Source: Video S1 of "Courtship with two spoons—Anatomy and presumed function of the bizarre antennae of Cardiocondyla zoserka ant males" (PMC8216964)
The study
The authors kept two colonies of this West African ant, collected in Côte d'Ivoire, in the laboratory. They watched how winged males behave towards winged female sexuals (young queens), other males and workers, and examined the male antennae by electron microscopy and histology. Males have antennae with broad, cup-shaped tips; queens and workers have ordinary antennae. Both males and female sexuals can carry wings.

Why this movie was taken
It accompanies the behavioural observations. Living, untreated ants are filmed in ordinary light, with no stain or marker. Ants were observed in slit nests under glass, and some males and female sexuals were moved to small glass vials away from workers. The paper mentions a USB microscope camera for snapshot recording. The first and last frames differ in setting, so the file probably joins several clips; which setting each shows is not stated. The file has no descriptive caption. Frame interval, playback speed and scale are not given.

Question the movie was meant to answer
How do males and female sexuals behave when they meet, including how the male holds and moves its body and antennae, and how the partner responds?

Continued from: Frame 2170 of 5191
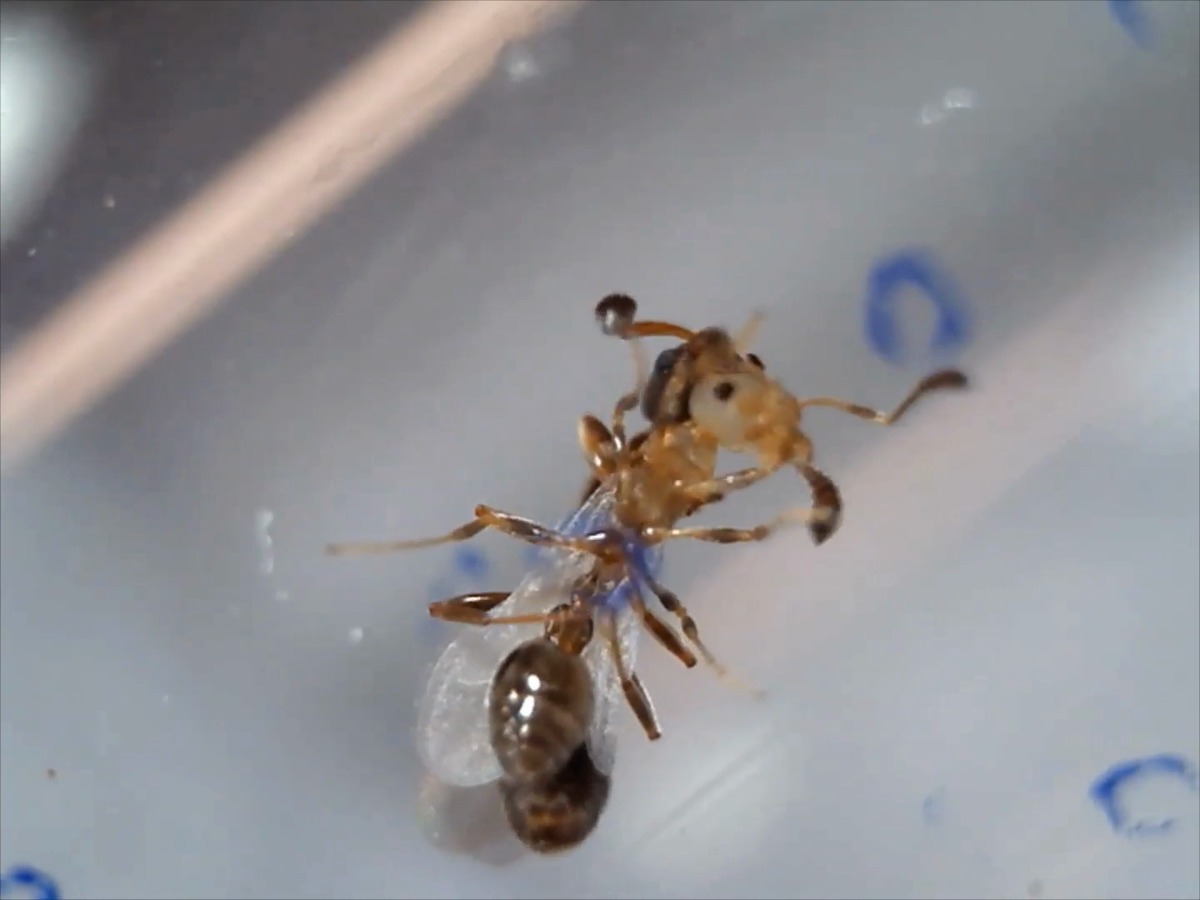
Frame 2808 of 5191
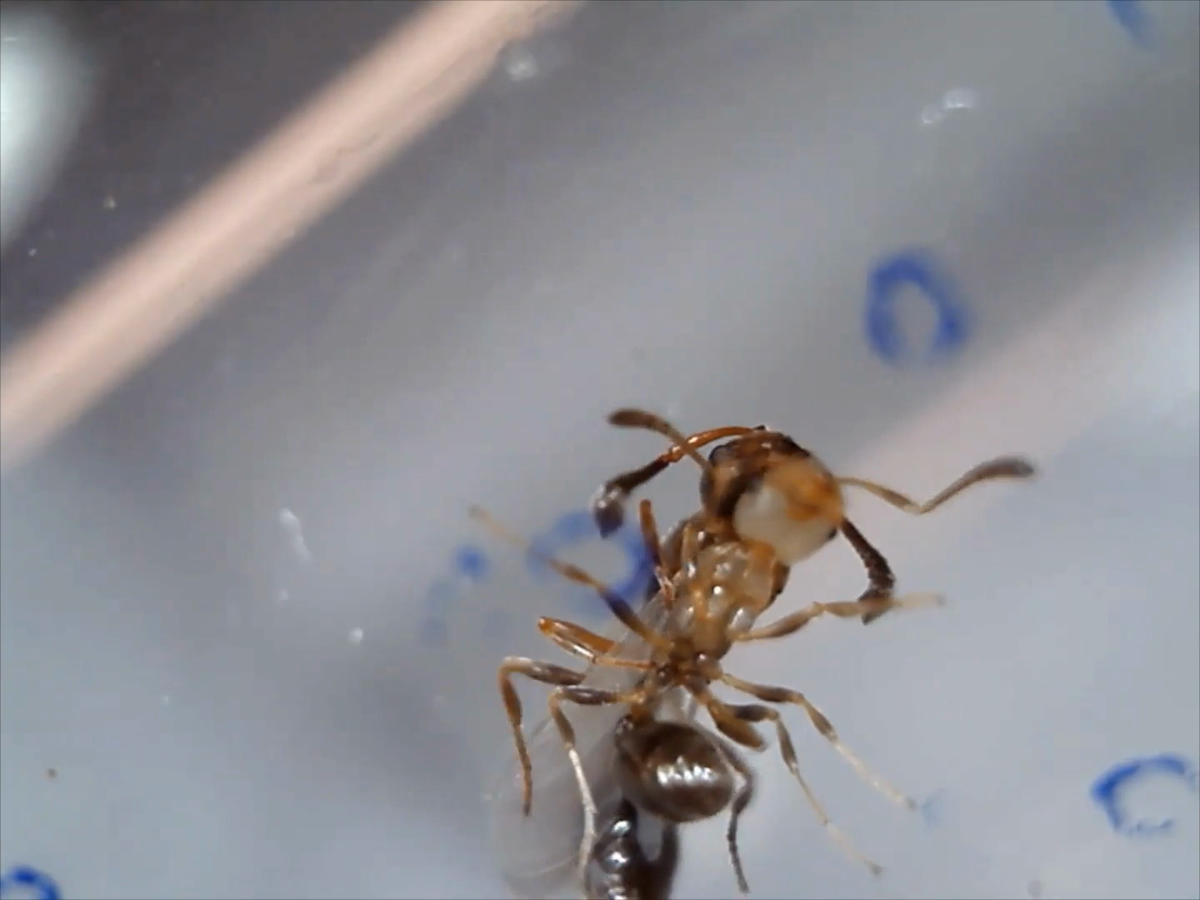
The male and young queen now make a clear copulation attempt, and his body does most of the work. His gaster first shifts from behind hers to beside it, the tips apart, while his cups curl on either side of her head. He then curls it across the underside of hers, its pale, stretched end segments landing partway along her belly, and slides that end back until it meets her tip, closing a loop. Her gaster keeps much the same outline and bends little, so he seems to search for her genital opening by dragging his tip along her. I cannot see the genitalia interlock, so coupling is likely but sperm transfer is unproven.

The contact is short: his gaster soon straightens and trails behind hers, which looks rounded, perhaps because it tilts away. Yet he stays mounted, his head behind hers, and she reopens her antennae without obvious struggle. Riding therefore outlasts genital contact, perhaps allowing another attempt or guarding her.

A dark passer-by moves alongside before the contact and is still at the pair's rear as it forms, without attacking. It carries wings and slender antennae, probably another female sexual.

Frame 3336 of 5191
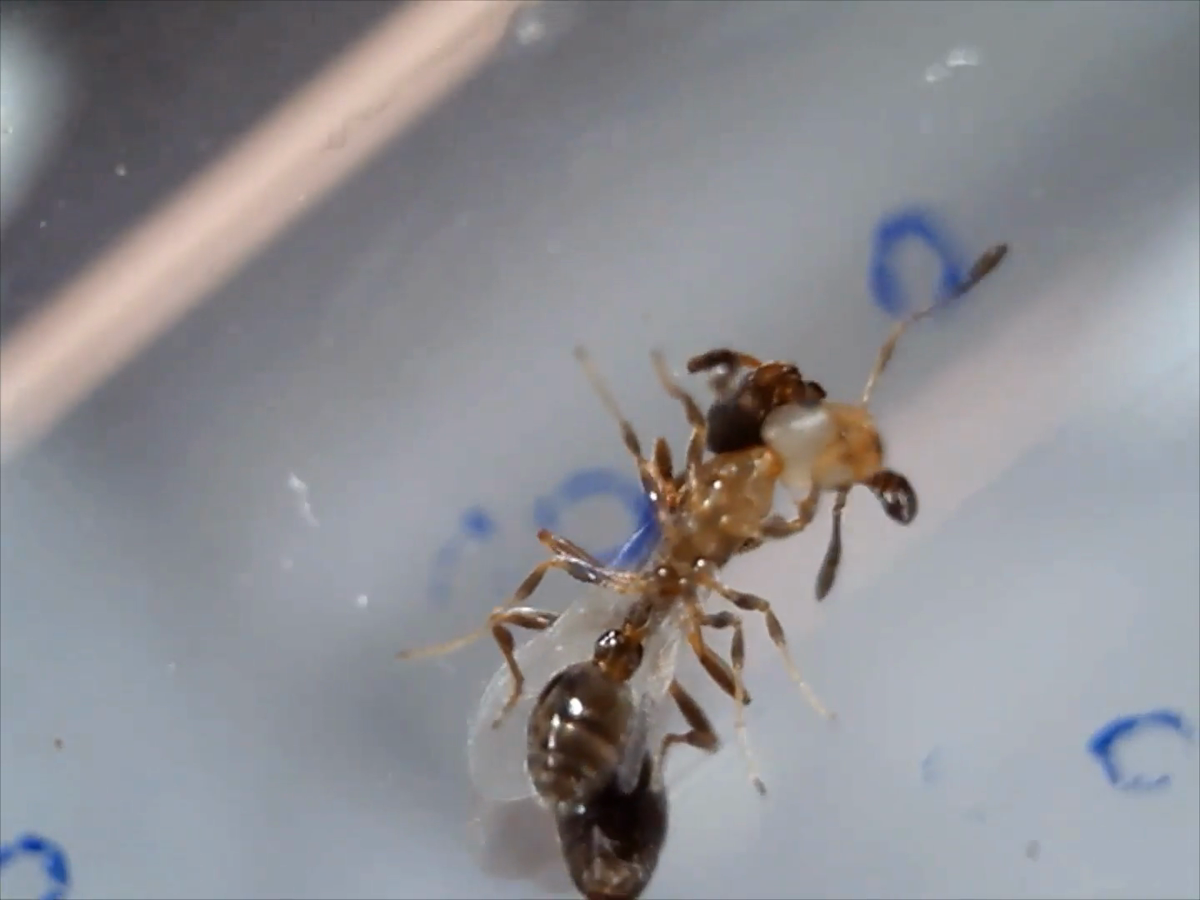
The male keeps riding after the brief union and repositions his whole body on the young queen, probably seeking a new angle for another attempt. His gaster swings from one side of hers to the other, then lies behind and partly under it, and it looks curled at one point. His tip still reaches past hers, so I see no renewed coupling. Her gaster later looks longer and more clearly banded than when it was rounded. She may be extending it, but the viewing angle changes too.

His head also crosses from one side of hers to the other and back. When it tips sideways his pale mandibles are visible and appear clear of her, which again suggests his legs do most of the holding. His cups stay mobile on either side of her head, and one ends with its hollow face exposed beside her mouth region and near her folded antenna. That placement would suit touching or scenting her antennae, though I see no transfer. She pivots in place, still probing ahead, without obvious struggle.

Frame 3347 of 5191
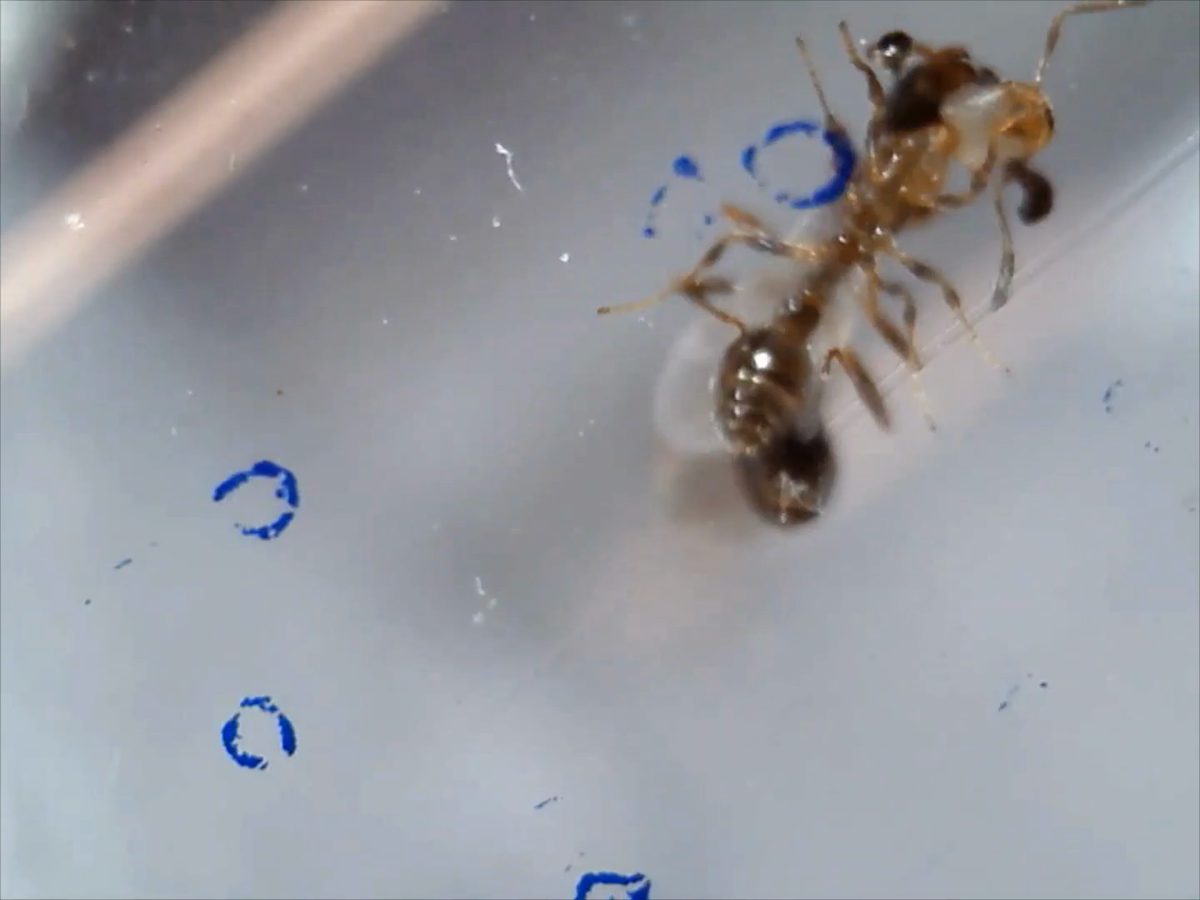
The pair holds its mounting posture, with no renewed copulation. The male and young queen keep their place relative to marks on the glass, so their apparent advance is a shift of the view. His gaster, now visible to its rounded end, still lies behind hers and reaches past it. I see no bend bringing the tips together, so this looks like a pause between attempts or continued guarding.

The antennae account for most of the small changes. The male's cup beside her mouth region turns its hollow face out of view and hangs curled near her lowered antenna, while the cup on the far side of his head now looks rounder, probably seen more end-on. Both seem to be reoriented while his body stays put, which again fits mobile contact or signalling organs better than clamps. The bright spots on the far cup may be glare rather than secretion. Her other antenna still reaches forward, and she shows no obvious struggle.

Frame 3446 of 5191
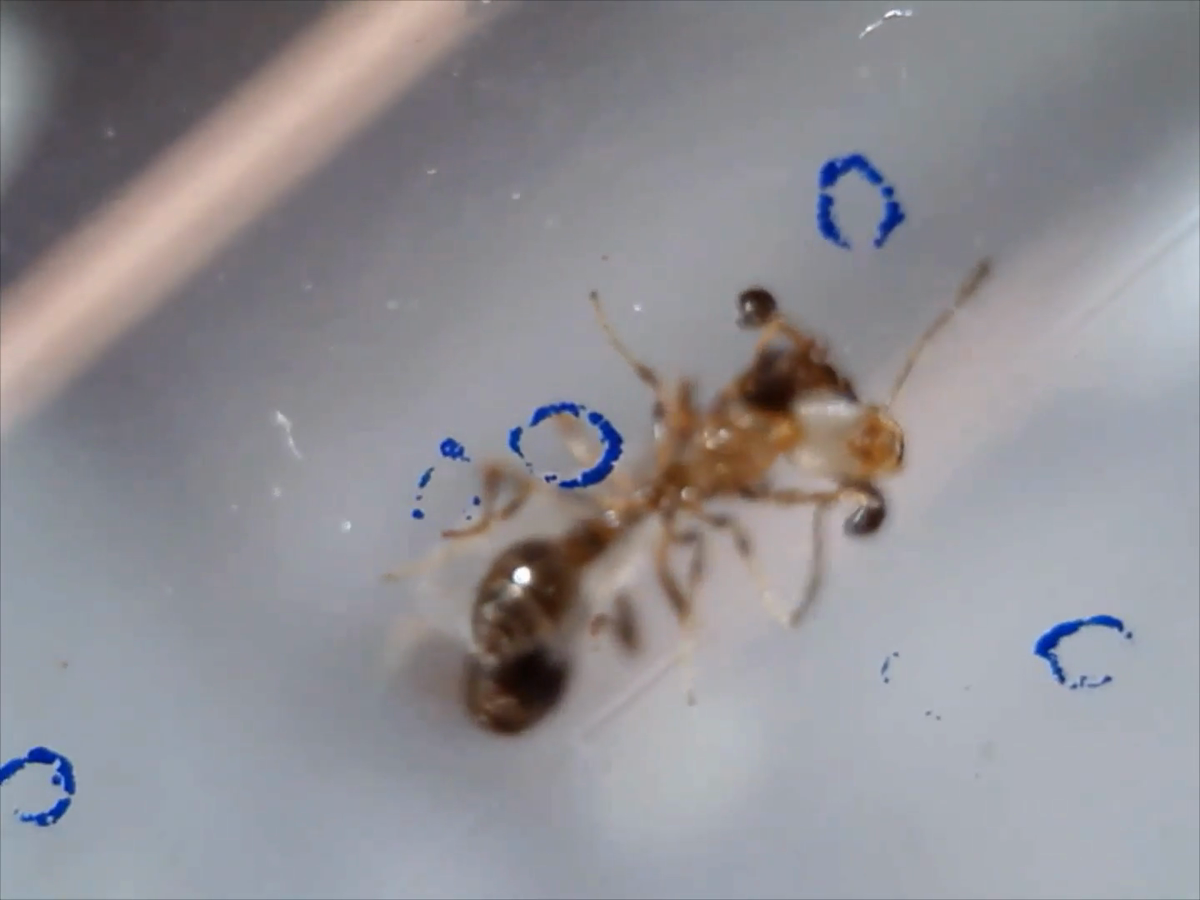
The male keeps courting from the mounted position without copulating again, and contact at the head is now the most active part of the encounter. The cup beside the young queen's mouth region swings down along her lowered antenna until the two nearly overlap, then separates and comes back up to her head. This close pass would suit stroking, scenting or sampling her antenna, but I see no transfer and cannot confirm touch. His other cup stays free on its outstretched scape, so the two antennae are used independently rather than as a paired clasp.

She repeatedly bends and straightens her forward antenna, probably still sampling her surroundings. Late on, one of her forelegs appears to reach toward the cup and her lowered antenna, which could be brushing, grooming or just a step. The pair pivots slightly, but his gaster stays behind and past hers, with the tips apart. She shows no obvious struggle, consistent with tolerated riding between attempts or after mating.

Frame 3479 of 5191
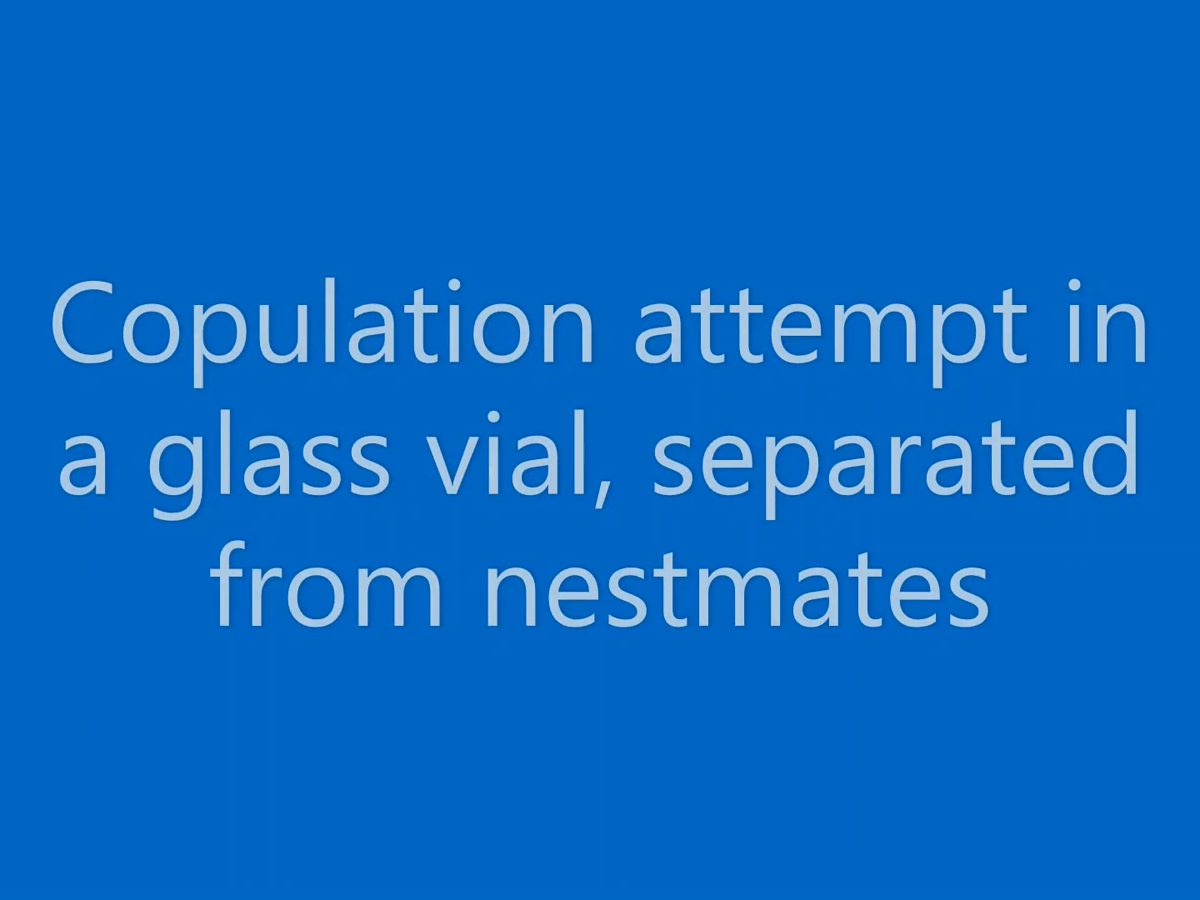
The ants are out of view: the second clip has ended and a title again announces a copulation attempt in a glass vial, separated from nestmates. The male was last seen still mounted, one cup beside the young queen's mouthparts and the gaster tips apart. How long he stayed on after the brief union, and whether he tried again, therefore remains unknown.

The wording does not say whether the next pair is new or the same one. If it is new, it offers a useful comparison: a recurrence of head-to-head riding, mobile cups and a brief curl of the male's gaster round to the female's tip would suggest a regular mating sequence rather than one male's habit. If it is the same pair, a further union would suggest that prolonged riding gives him repeated attempts. Other ants may still appear, since the previous vial clip included at least one winged passer-by.

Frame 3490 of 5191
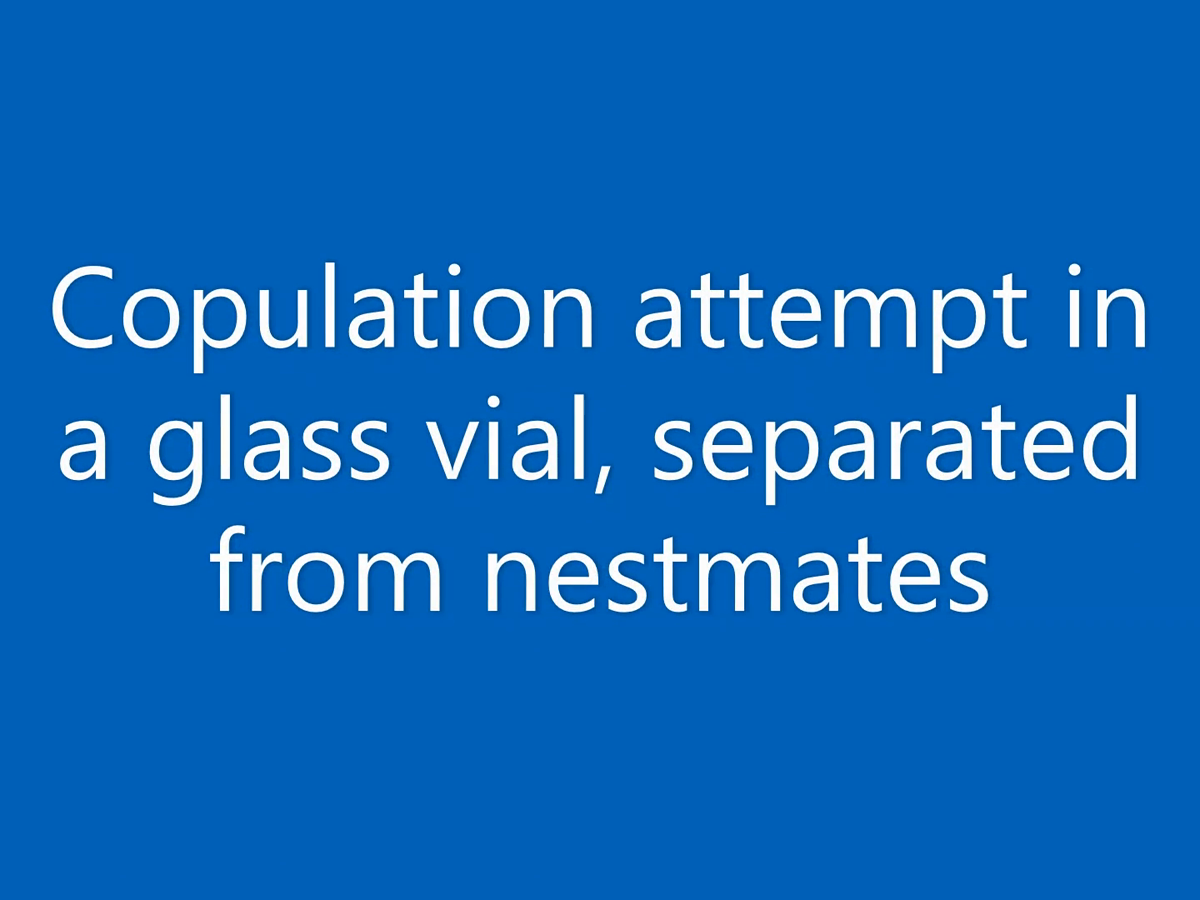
No ant is in view, because the same title still stands between clips, so the interval adds nothing about courtship or mating. The young queen and her mounted male cannot be followed past the end of the previous clip, and the missing time could hide a dismount or another union.

The title does help with the social setting. The last clip carried the same wording yet included a winged passer-by with slender antennae, so "separated from nestmates" probably means away from workers and the rest of the colony, with several males and young queens kept together. If so, the next male may also court with rivals or other females nearby, and any calm shown by the pair cannot be credited to complete isolation.

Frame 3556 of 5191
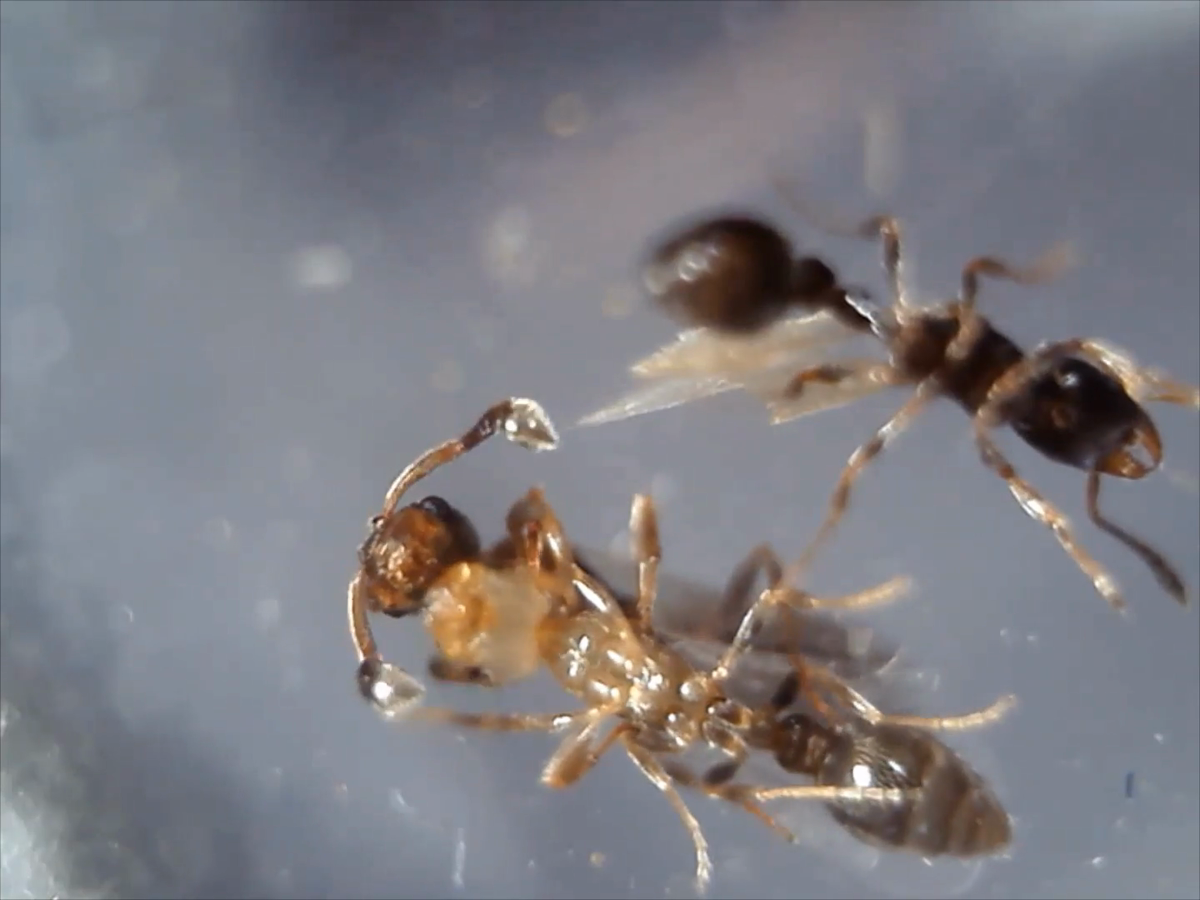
The male sweeps both antennae outward from beside what is probably the young queen's head, so the head-to-head display recurs in this clip. One cup starts tucked close to his head and within moments stands well away on an opened antenna; the other shifts less. Their pale, concave faces turn back toward her, which would suit presenting the cups to her antennae or mouthparts, or sampling her. Their shine may be lining or glare, not necessarily secretion.

The pair seems to be viewed from below, with her paler underside nearest us and his darker, large-eyed head projecting ahead of hers. Only one gaster is clear, banded and straight, so I see no inward bend or coupling. Bodies and legs hardly move, so the display needs no change of mount.

A dark winged ant with slender antennae, probably another female sexual, stands beside them moving an antenna, and its leg overlaps theirs. This supports sexuals sharing a vial; it shows no aggression.

